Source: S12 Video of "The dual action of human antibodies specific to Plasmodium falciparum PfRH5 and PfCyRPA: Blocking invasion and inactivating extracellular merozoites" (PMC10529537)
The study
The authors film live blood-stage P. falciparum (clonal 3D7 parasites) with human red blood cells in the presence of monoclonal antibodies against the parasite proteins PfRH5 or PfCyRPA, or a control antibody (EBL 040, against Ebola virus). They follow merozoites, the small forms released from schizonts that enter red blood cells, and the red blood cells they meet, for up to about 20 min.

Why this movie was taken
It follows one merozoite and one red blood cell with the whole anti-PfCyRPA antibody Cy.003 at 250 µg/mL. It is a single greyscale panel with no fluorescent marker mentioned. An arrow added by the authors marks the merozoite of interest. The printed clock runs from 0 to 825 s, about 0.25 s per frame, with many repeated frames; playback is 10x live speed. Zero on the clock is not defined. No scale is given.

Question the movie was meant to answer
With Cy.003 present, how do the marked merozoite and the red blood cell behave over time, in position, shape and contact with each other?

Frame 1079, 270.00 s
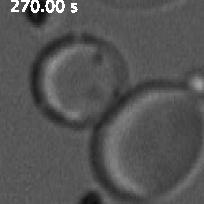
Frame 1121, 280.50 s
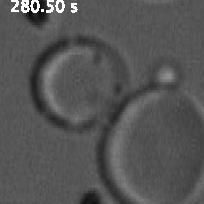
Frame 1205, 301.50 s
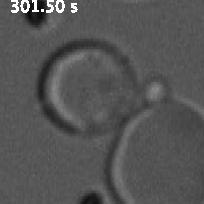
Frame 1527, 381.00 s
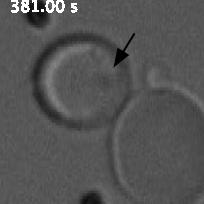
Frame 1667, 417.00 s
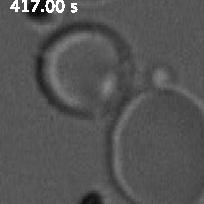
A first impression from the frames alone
The rounded host looks too wide for a simple volume-conserving or shrunken sphere. Frames: the smooth host is roughly four-fifths as wide as the newcomer, whose far edge is partly cropped. Established: a normal red cell has much spare membrane, so a true sphere of unchanged volume would be clearly narrower, and a dehydrated one narrower still. Inference: either the host gained volume, so the late phase is swelling through ion entry or a leak, or it is a thick cup or disc and not a sphere. The first reading would contradict the water-loss driver proposed in the notes.

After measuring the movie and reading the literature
Rounded red cell: excess width not shown
One invaded red blood cell that rounded up looked too wide for a sphere of normal volume, but measured against whole neighbours it is about three quarters of a flat cell's width, which is too close to a normal-volume sphere, given blurred edges, to show either swelling or shrinkage.

Tests that would decide this, cell height, volume and haemoglobin concentration, cannot be run on a single bright-field plane. The claim kept is narrow: in 1 of 1 host examined, excess width is not demonstrated. Cause is untested.

After invasion a red cell commonly throws out spikes, rounds up and later relaxes. The first reader judged this host, once smooth, too wide for a sphere of unchanged volume. The smooth round stage is real: from about 270 s the dark rim stays near 45 px radius to the end.

S7 Video is the same event uncropped, so the newcomer and its neighbours can be measured whole. The newcomer is ordinary in size. My first comparison gave 0.69-0.73 of its width. Repeating it inside S7 at 16 time points gave 0.76 by steepest edge, with six flat cells spanning 0.67-0.80, and 0.82 if dark lines are compared, which favours the host. A normal disc turned into an equal-volume sphere should be about 0.71 as wide. Cube-law errors make the measured 0.73-0.76 mean roughly 1.07-1.2 times a nominal 90 fL, inside ordinary variation between cells. The reader's 0.8 is at the upper side and would mean about 1.4 times.

Several results go against a plain normal-volume sphere. The repeat was higher than the first measurement. A rounded cell in S3 is narrower, 0.61-0.67 of 12-13 flat cells. The host is 0.81-0.89 of its own crenated starting outline. Simulation supports halo inflation at a low condenser aperture but is inconsistent at a wider one. A smooth sphere of this size would also leave about a quarter of normal membrane unaccounted for, so a thick cup or hidden folds remain likely enough.

The radius rises 4.6% as the last spicules disappear, then stops. Spicule retraction explains this as well as water entry. No continuing growth or lysis is seen.

Only 1 of 4 independent movies had a comparable rounded cell, and it did not repeat the excess; S1, S5 and S11 could not test it.

The source paper says hosts become spherical and times recovery, which is longer with Cy.003. No figure gives a host width or volume. Lattice light-sheet work already measured surface area and reduced volume around invasion and found no Gardos link. This is mainly an edge-definition problem on a known response; modest swelling is neither shown nor excluded.

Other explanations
1. Thick cup or other non-sphere (shape; can overlap with the best explanation), about 40%. For: a smooth 5.5-5.9 um sphere uses only about 0.7-0.8 of a nominal 135 um2, so membrane must be folded, hidden or shed. Against: no cup opening resolved. Height was not measured.
2. Real volume gain above resting, about 17%. For: ratios 0.76-0.82, S3 cell narrower, ratio to own outline, +4.6% radius. Against: no growth for about 500 s, no visible lysis, the rise coincides with spicule loss.
3. Regain after earlier shrinkage, without exceeding resting volume, about 13%. +4.6% radius would be about +14% volume if both shapes were spheres, but spicules hold uncounted material.
4. Net dehydration persists, about 10%. Lower ratios (0.67-0.69) allow it.
5. Newcomer unusually small: rejected, it is typical.

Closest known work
PMC8206130 (opened), nearest: lattice light-sheet of P. falciparum invasion; host surface area falls, reduced volume rises and the cell becomes more spherical; Gardos-channel inhibition was not linked to echinocytosis. Same: host rounds after invasion. Different: true 3D data, no antibody, and no late smooth stage in the passages read. Left as new: only that one host stayed a smooth round body for about 9 min with Cy.003; its volume is not known.
PMC4344246 (opened): echinocytosis lasts 5-10 min and then the cell returns to biconcave shape; no host volumes in passages read.
Abstracts only: PMC10113305 (Yoda1, calcium and echinocytosis), PMC2659444 (infected-cell volume model over 48 h).

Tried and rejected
Host outermost-fringe fit in S7 (28-30 px): mixed fringes plus frame edge; replaced by restricted fits. Bright-rim fit on the host (18.7 px): picks the inner glow, not the edge. Registration at some times was weak (0.44-0.49). Starting outline as volume reference: already crenated. First S3 neighbour fits partly missed and were redone on 12-13 cells. My first ratio of 0.71 was too tidy and is withdrawn as a single value.

